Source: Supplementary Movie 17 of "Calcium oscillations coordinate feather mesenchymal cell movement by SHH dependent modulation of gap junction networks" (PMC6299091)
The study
The authors use cultured embryonic chicken dorsal skin to ask how ion channels, gap junctions and calcium signals relate to the movement of mesenchymal cells while feather buds elongate.

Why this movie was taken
It is part of the basic description of calcium in elongating buds, with no drug or stimulus mentioned for this movie. The skin is from a Hamburger & Hamilton stage 34 embryo, cut into a one-bud-wide strip and laid on its side, so the bud is seen in profile. The skin was infected with a virus (RCAS) carrying GCaMP6s-T2A-mCherry; expression differs between cells. Left panel: GCaMP6s (green, brighter when calcium rises) and mCherry (red, a reference for expression level). Right panel: the GCaMP6s/mCherry ratio in pseudocolour; in this paper's ratio images blue is low and red is high, but the values for this movie are not given here. Anterior and posterior, and epithelium and mesenchyme, are not labelled in the frames. Printed clock 00:00:00 to 00:02:41 (read as h:min:s), about 3 s per distinct frame (estimated). Scale bar 50 µm.

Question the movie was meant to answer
Does calcium change in cells of the untreated feather bud over a few minutes, and if so where, when and for how long?

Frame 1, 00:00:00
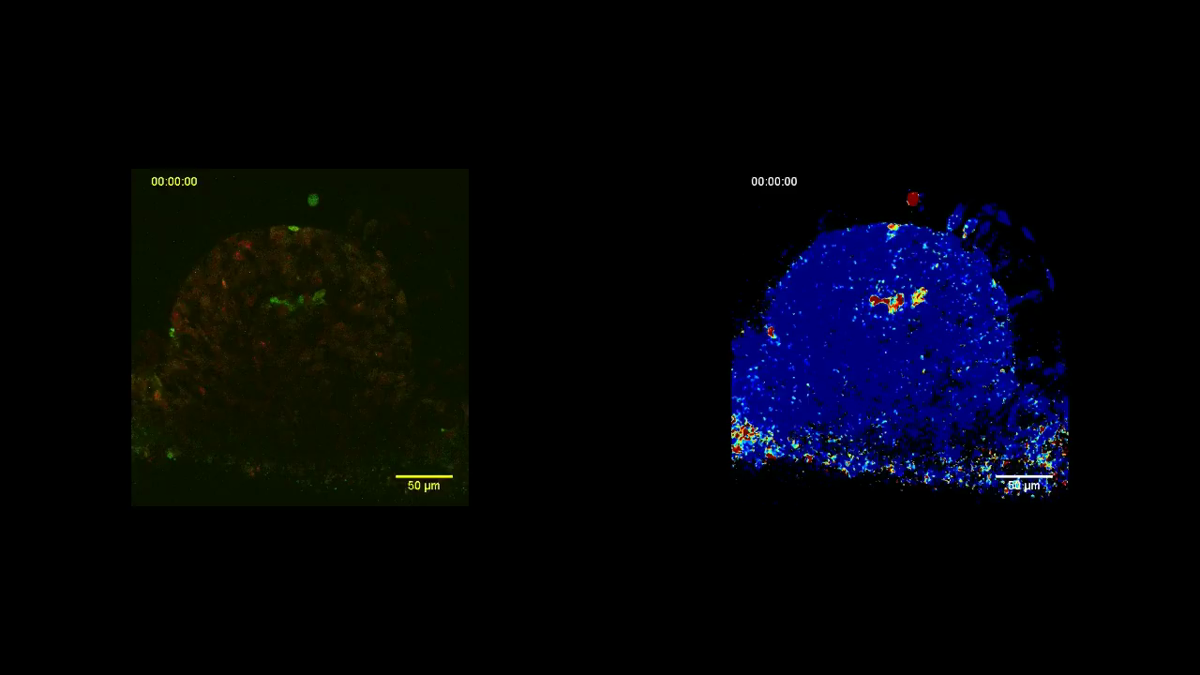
A stage 34 feather bud is a core of mesenchymal cells under a cap of epithelium, and directed movement of the mesenchymal cells helps the bud elongate. Cells generally hold cytosolic calcium low by pumping it out or into the endoplasmic reticulum; opening membrane or store channels lets it surge, and gap junctions can electrically couple neighbours or pass small messengers between them. Such surges can alter actomyosin contraction and motility. GCaMP6s brightens when it binds calcium, while mCherry, made from the same transcript, corrects for uneven viral expression. With no drug or stimulus mentioned, the recording asks whether bud cells generate calcium changes of their own.

The well-labelled dome is probably the mesenchyme alone. On one side, elongated cells stand upright outside it and flatter ones lie farther out, a band about 35 µm thick that fits sparsely infected epithelium; other buds from this study show the same layer.

Most of the dome is at a low ratio, consistent with resting calcium. The exception is a chain of perhaps two or three adjoining cells, about 50 µm long, in the distal core, with strong GCaMP6s signal and a high ratio; they are probably mesenchymal. Spots at the tip and on one flank are also high, and sit on the dome's border where the two layers meet. The speckled high ratios along the base are less trustworthy, because both reporters are dim there. A bright rounded body about 25 µm beyond the tip, probably in or on the epithelium, may be a dying cell. One frame cannot distinguish a transient from sustained high calcium, or show coupling.

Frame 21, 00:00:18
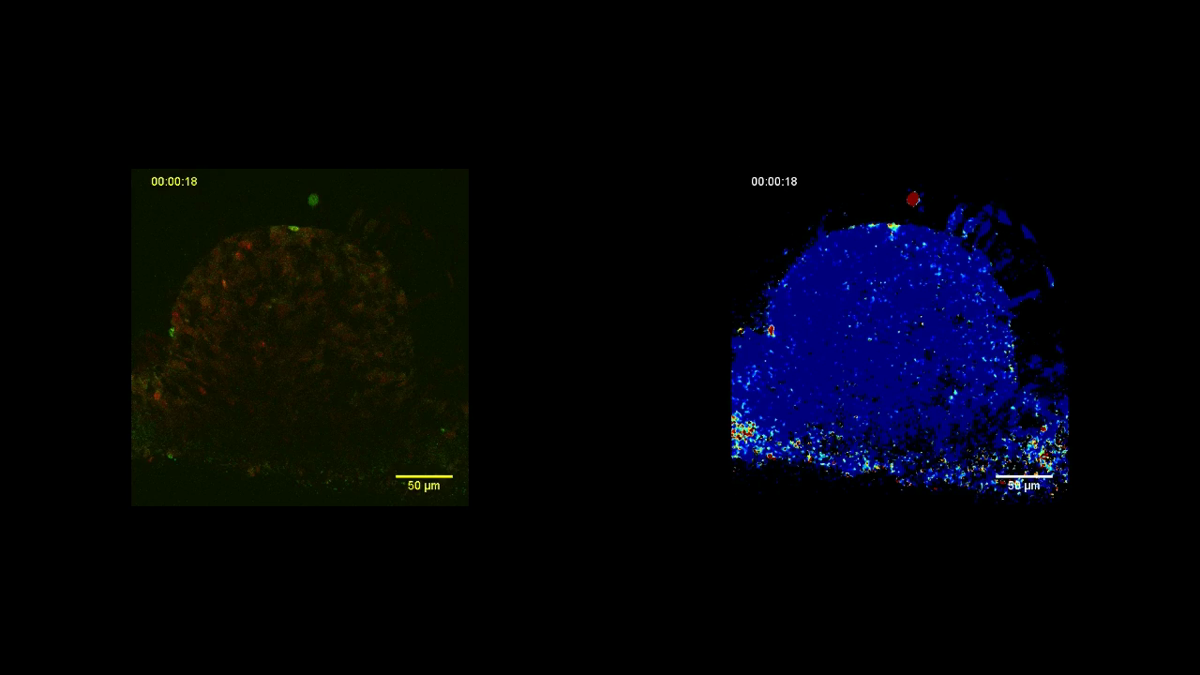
The core cells were in a calcium transient, and over these 18 s they return to rest. The fall is staggered: by 3 s the cell at the end farther from the bright flank spot is already low and the middle of the chain is falling, while the cell at the other end is still high. That last cell drops sharply by 6 s, leaves a weak trace at 9 s and has a near-baseline ratio by 15 s. The tissue stays in place and mCherry in these cells does not fall, so they did not simply move out of focus. Pumps probably returned calcium to the endoplasmic reticulum or expelled it. Purified GCaMP6s releases calcium with a half-time of about 0.35 s at 37 °C (PMC5138832), so the tail of several seconds mostly reflects the cell's own clearance.

The order could reflect a signal passing through gap junctions, or simply smaller or faster-clearing transients in some cells. The rise was missed, so neither the direction of spread nor the full duration is known. A cell about 15 µm proximal to the flank spot also dims in GCaMP6s, a weaker recovery, while a cell beside the tip spot brightens slightly. The flank spot stays high, suggesting sustained calcium or a damaged cell; the tip spot has begun to decline.

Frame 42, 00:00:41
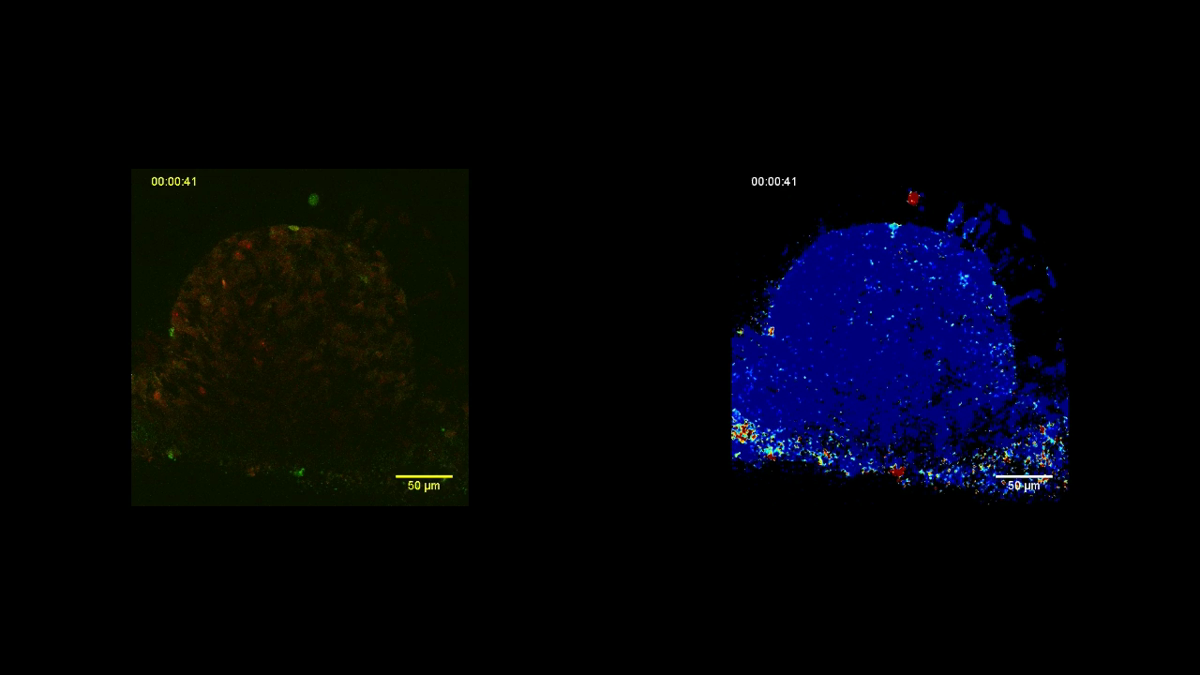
Several new sites raise calcium in the untreated skin while the core chain stays at rest, so activity is sporadic and local rather than sweeping through the bud. Two cells at the base of the tissue fire first, one from about 0:22 to 0:28 and another from about 0:25 to 0:34; in the second, GCaMP6s roughly doubles and the ratio saturates. A cell or small patch in the distal core, near the flank opposite the bright flank spot, is modestly raised by 31 s and stays up at 41 s with a small GCaMP6s gain. A third basal cell, lying between the first two, rises at 37 s and is saturated at 41 s. GCaMP6s itself brightens at these basal sites, so this is more than the noisy ratio of that dim region.

The different speeds could reflect slow, limited calcium entry in the distal core and abrupt store release or influx at the base, though neither source is shown. The basal cells fire roughly 55–80 µm from the third and in no outward order, and no wave links the sites to each other or to the chain. In cultured embryonic kidney mesenchyme, spontaneous calcium signals are likewise irregular and rarely spread between cells (PMC6404591).

The tip spot keeps declining, and the cell beside it has returned to its earlier level by 0:28.

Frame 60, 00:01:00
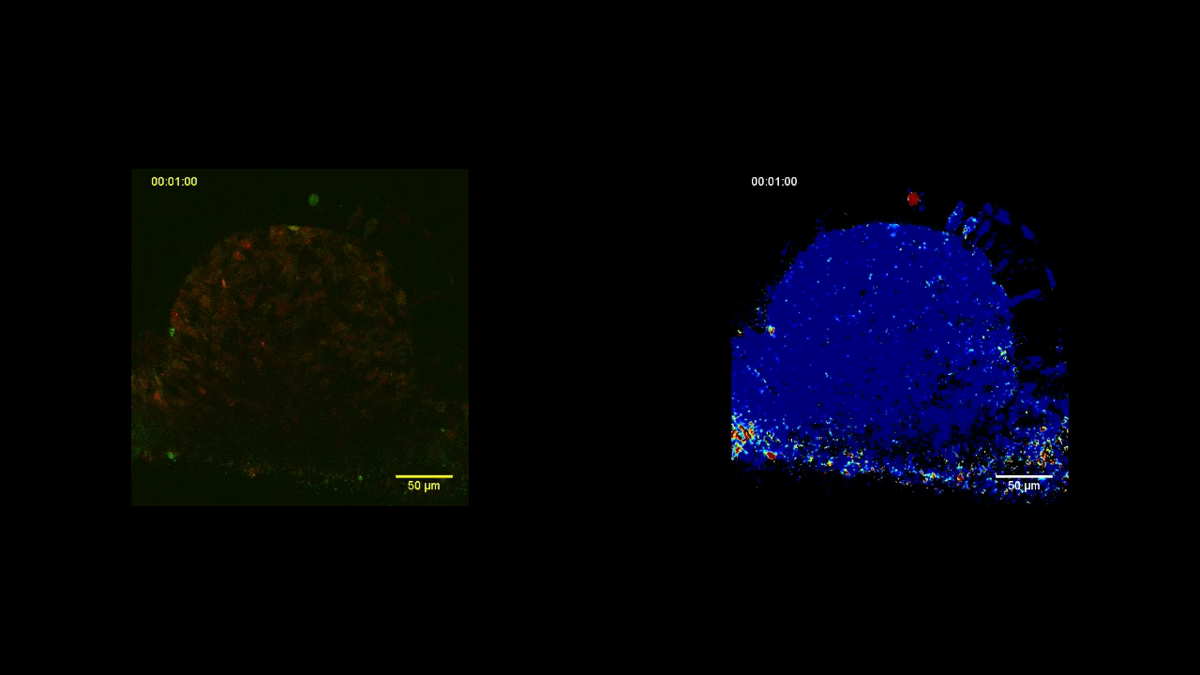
The two sites that were high at 0:41 have now returned to rest, so both produced self-limited transients. The basal cell's ratio shrinks by 44 s, is patchy to about 53 s and is lost in the basal speckle by about 56 s, while its GCaMP6s fades steadily. Its excursion therefore lasts roughly 15–20 s. The distal-core cell or patch keeps its modest rise until about 53 s, then its ratio falls within one or two frames, giving roughly 20–25 s in all. Pumps in both probably outpaced calcium entry or release, with weaker or longer input in the distal site.

Another basal spot, about 55 µm from that cell, rises from about 50 s and is clear in GCaMP6s as well as ratio by 53 s. With the tissue between showing no moving front, independent firing is as plausible as coupling. An elongated, probably epithelial cell beside the dome near the tip may also be rising slightly. The core chain stays quiet, and the tip spot is at its lowest since the start, with its mCherry unchanged.

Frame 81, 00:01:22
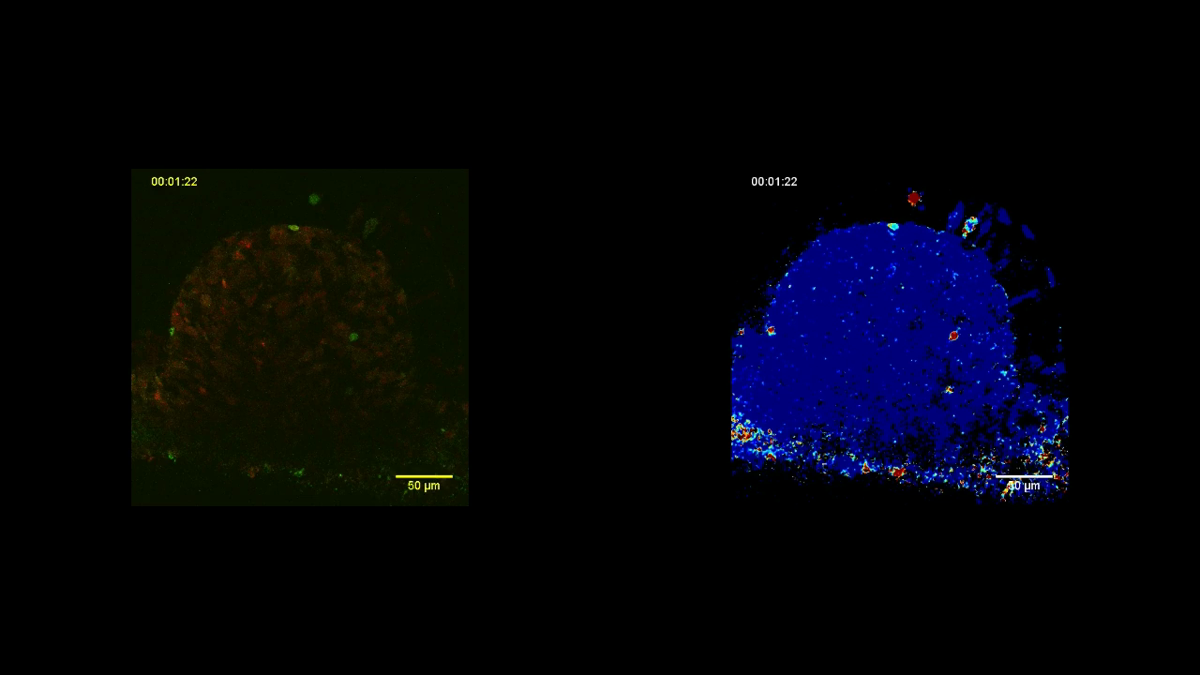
A core cell switches abruptly from rest to high calcium, catching a fast rising phase that was missed in the core chain. About 50 µm inside the flank opposite the bright flank spot, so probably mesenchymal, it is quiet at 1:09, saturated at 1:12 and still high at 1:22. GCaMP6s brightens with it, ruling out ratio noise alone. Onset within one frame suggests regenerative store release or sudden channel opening; a plateau of at least 10 s implies that input continues or clearance is slow. Its neighbours stay at rest, so any coupling does not visibly spread calcium. A smaller spot about 50 µm deeper switches on at 1:22, with a small GCaMP6s gain and no front between them.

At the base, cells fire again where they fired before. One that was active near 0:30 is high from about 1:03 to 1:12, and the cell that was high at 0:41 rises again from 1:12 in the same place to within a few micrometres, so it is probably the same cell. The spot that appeared near 0:50 fades by about 1:06–1:09.

The elongated cell beside the dome near the tip does rise, clearly from 1:06 with a peak near 1:12. It stands upright outside the mesenchyme, so calcium activity is probably not confined to one layer. The tip spot climbs again, so its calcium fluctuates rather than simply recovering.

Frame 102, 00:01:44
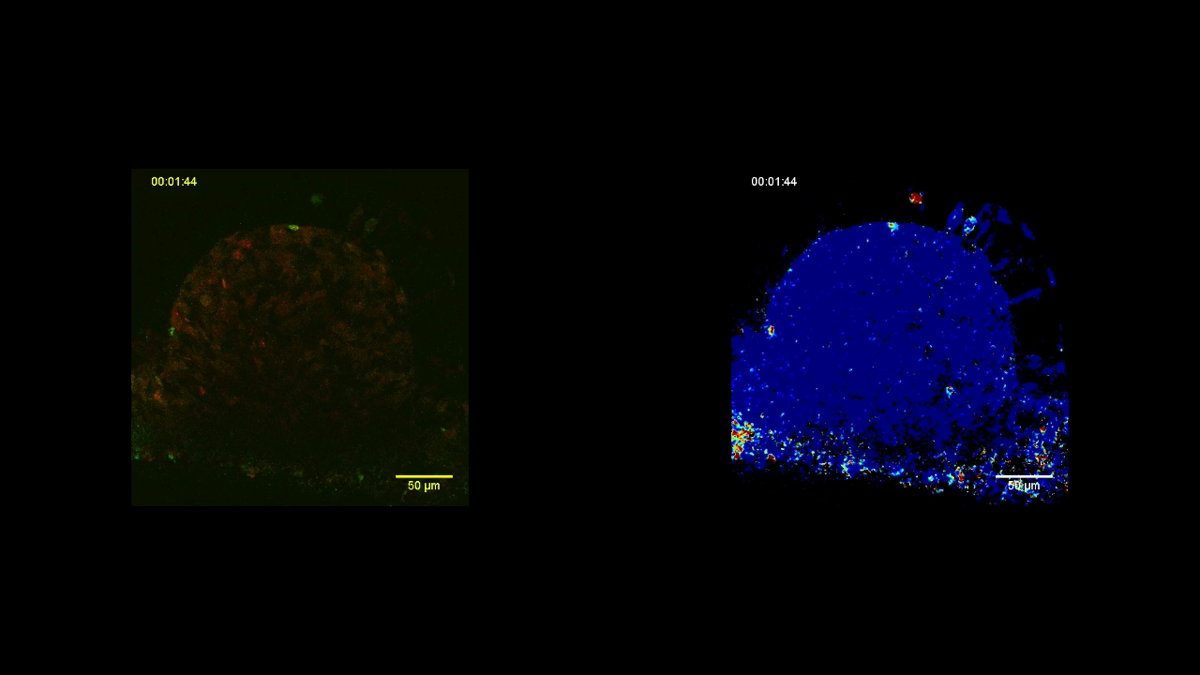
The core cell that switched on abruptly now shuts its calcium signal off far more slowly, which completes the first core transient seen from rise to recovery. Its ratio stays saturated until about 1:28, breaks up through 1:31–1:38, is a faint trace at 1:41 and is at baseline by 1:44, with GCaMP6s dimming alongside. The excursion therefore lasts about 30 s. Fast onset, plateau and gradual decay suggest that calcium release or entry wanes until pumps win; GCaMP6s unbinds calcium in under a second in vitro (PMC5138832), too fast to produce this decay.

The deeper core spot, which came on about 10 s after that cell, peaks around 1:28–1:31 and remains weakly raised at 1:44. Its GCaMP6s rises and falls with the ratio, so a second, dimmer core cell is having a real transient. The lag could mean delayed signalling or independent firing; the tissue between never visibly rises, so nothing favours coupling.

The repeating basal cell fades by about 1:31, giving roughly 15–20 s, while the basal spot about 55 µm from it rises again from about 1:25. The elongated, probably epithelial cell declines only partly, while the flank spot remains high. No clear new core transient begins.

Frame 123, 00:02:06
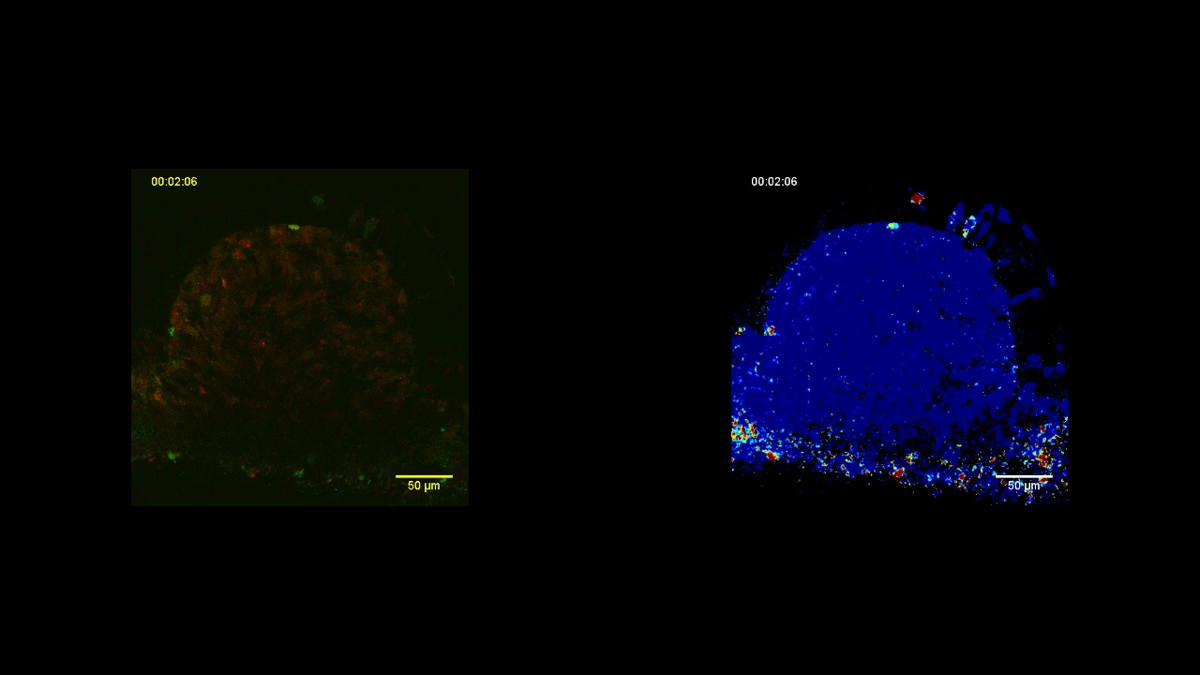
The core falls largely quiet while firing shifts to the base, so calcium activity in this untreated skin moves between sites without building into a bud-wide signal. The deeper core spot, still weakly raised at 1:44, is at baseline by 1:47, so its transient lasted roughly 25 s. A small core patch between that site and the nearby flank rises modestly at 1:57 and is nearly gone by 2:00. GCaMP6s gains slightly in both frames, so it is probably a brief, small calcium release.

At the base, one compact high-ratio spot fades by about 2:00, and the repeating cell roughly 55 µm away rises at 2:00 and is still high at 2:06, its third firing. Another basal cell, over 100 µm farther along, climbs again from about 2:03. GCaMP6s supports both, so noise alone is unlikely. The succession could suggest a relay, but no front crosses the intervening tissue; independent firing remains as plausible.

Inside the flank that carries the bright spot, a rounded cell has been gaining GCaMP6s slowly for over half a minute with nearly steady mCherry, and its ratio now begins to show it. Such a slow climb suggests a small excess of entry or release over pumping rather than sudden channel opening. The tip spot stays modestly raised and the flank spot high.

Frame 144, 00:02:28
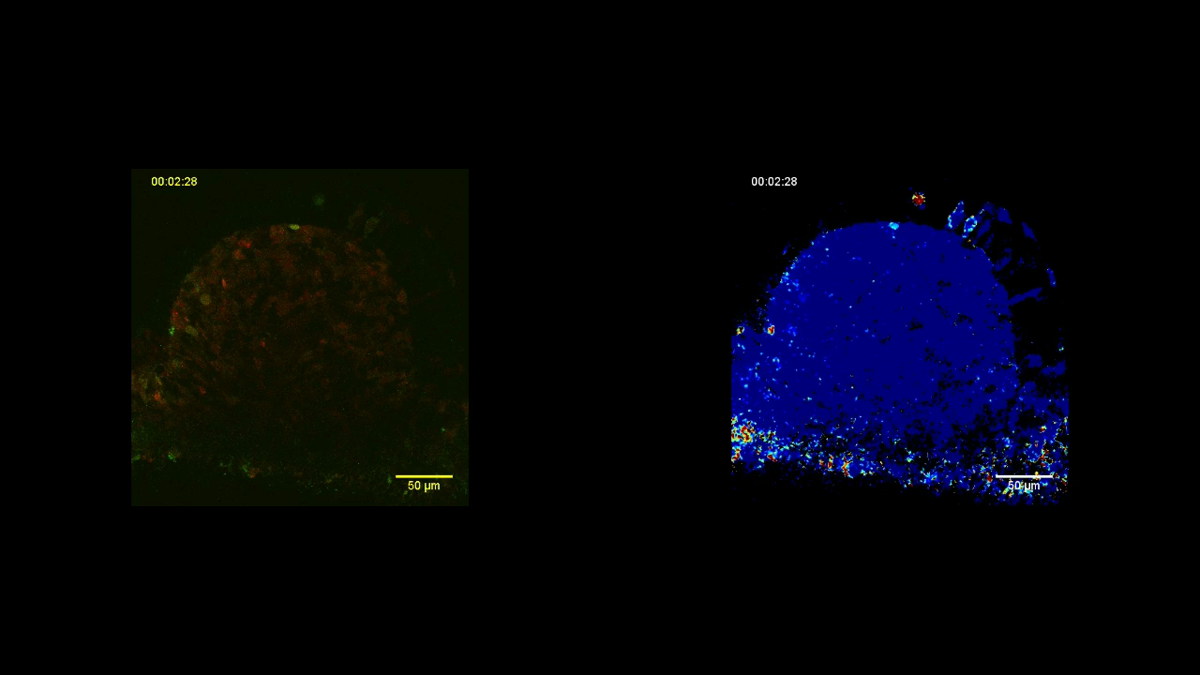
Cells just inside the flank that carries the bright spot now raise calcium one after another, while the rest of the core stays at rest, so the active sites shift again. The rounded cell about 40–50 µm distal to that spot continues its slow climb, peaks near 2:19 and is past its peak but still above its first-minute GCaMP6s level at 2:28. A neighbour about 10 µm away switches on within one frame at 2:22 and is high at 2:28, when a cell beside the spot begins to brighten. A smaller site proximal to the spot rises around 2:16–2:25. Ratios stay low, suggesting limited entry or release. The short lag between the two neighbours would fit a signal passing between them, perhaps through gap junctions, but the active cells jump distally and then proximally, so there is no single direction of spread.

At the base, the repeating cell dips at 2:09, recovers and is lost by about 2:22, roughly 20 s in all. The cell over 100 µm away, raised since 2:03, stays high until about 2:25. A cell between them fires from 2:16, is saturated at 2:19–2:25 and is fading by 2:28. Firing between two already active cells argues against a simple one-way relay, though not against coupling. The tip spot declines. The elongated, probably epithelial cell flares again at 2:22–2:25, brightest first at the end farthest from the mesenchyme.

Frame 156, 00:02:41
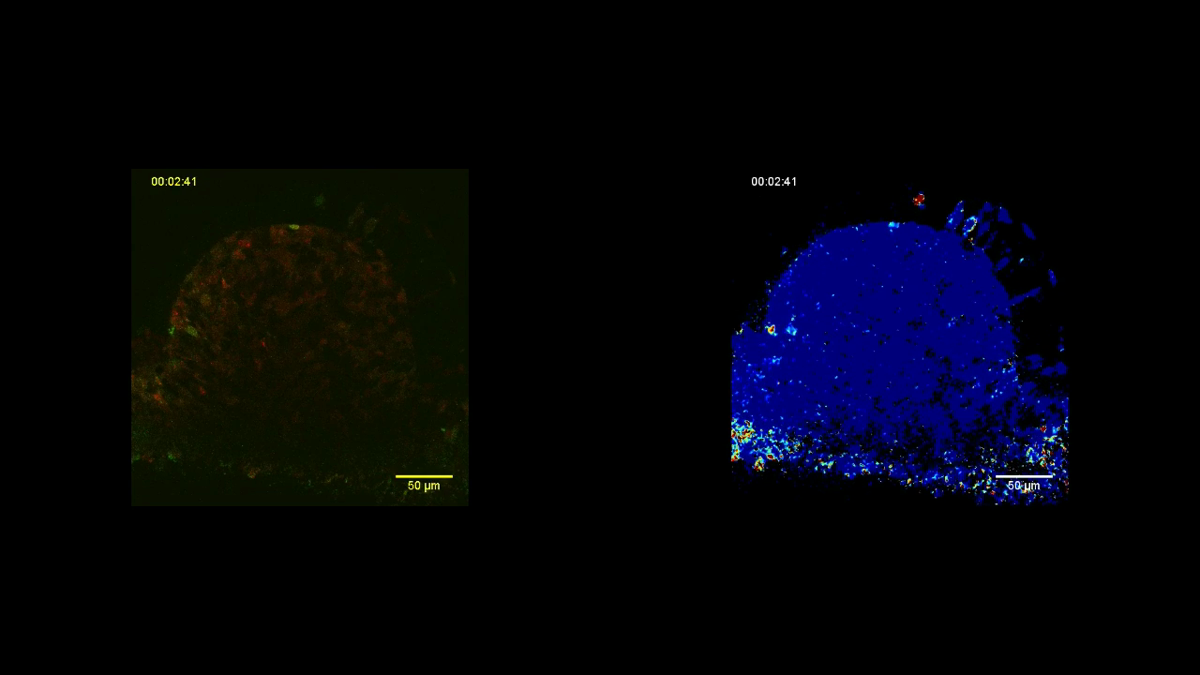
The cell just inside the bud beside the bright flank spot sustains a modest calcium rise as the recording ends. Its ratio is clearly raised by 2:31 and still up at 2:41, at least 10 s, with a bright GCaMP6s body and unchanged mCherry. A level plateau short of saturation suggests calcium entry or release roughly balanced by pumping. The nearby flank spot could be signalling to it, but it has been high throughout, so proximity alone does not explain the timing. The two neighbouring distal-flank cells fade meanwhile, so the flank shows overlapping single-cell transients rather than a growing wave. The deep core stays at rest.

At the base, the frequently firing cell on the side away from that flank is last high at about 2:35 and is lost by 2:38. Below the flank a few compact spots remain raised at 2:41. One of these has also gained mCherry, so movement into the plane may add to it. The elongated, probably epithelial cell returns near its earlier GCaMP6s level by 2:31 and shows no convincing further rise. The rounded body beyond the tip has lost most of its GCaMP6s signal and shifted several micrometres, as a dying or loose cell might.

Overall, untreated bud tissue produces calcium transients of mostly 10–30 s in scattered single cells or small groups. No wave is visible at this sampling in this plane, but this neither excludes gap-junction coupling nor links the transients to cell movement.

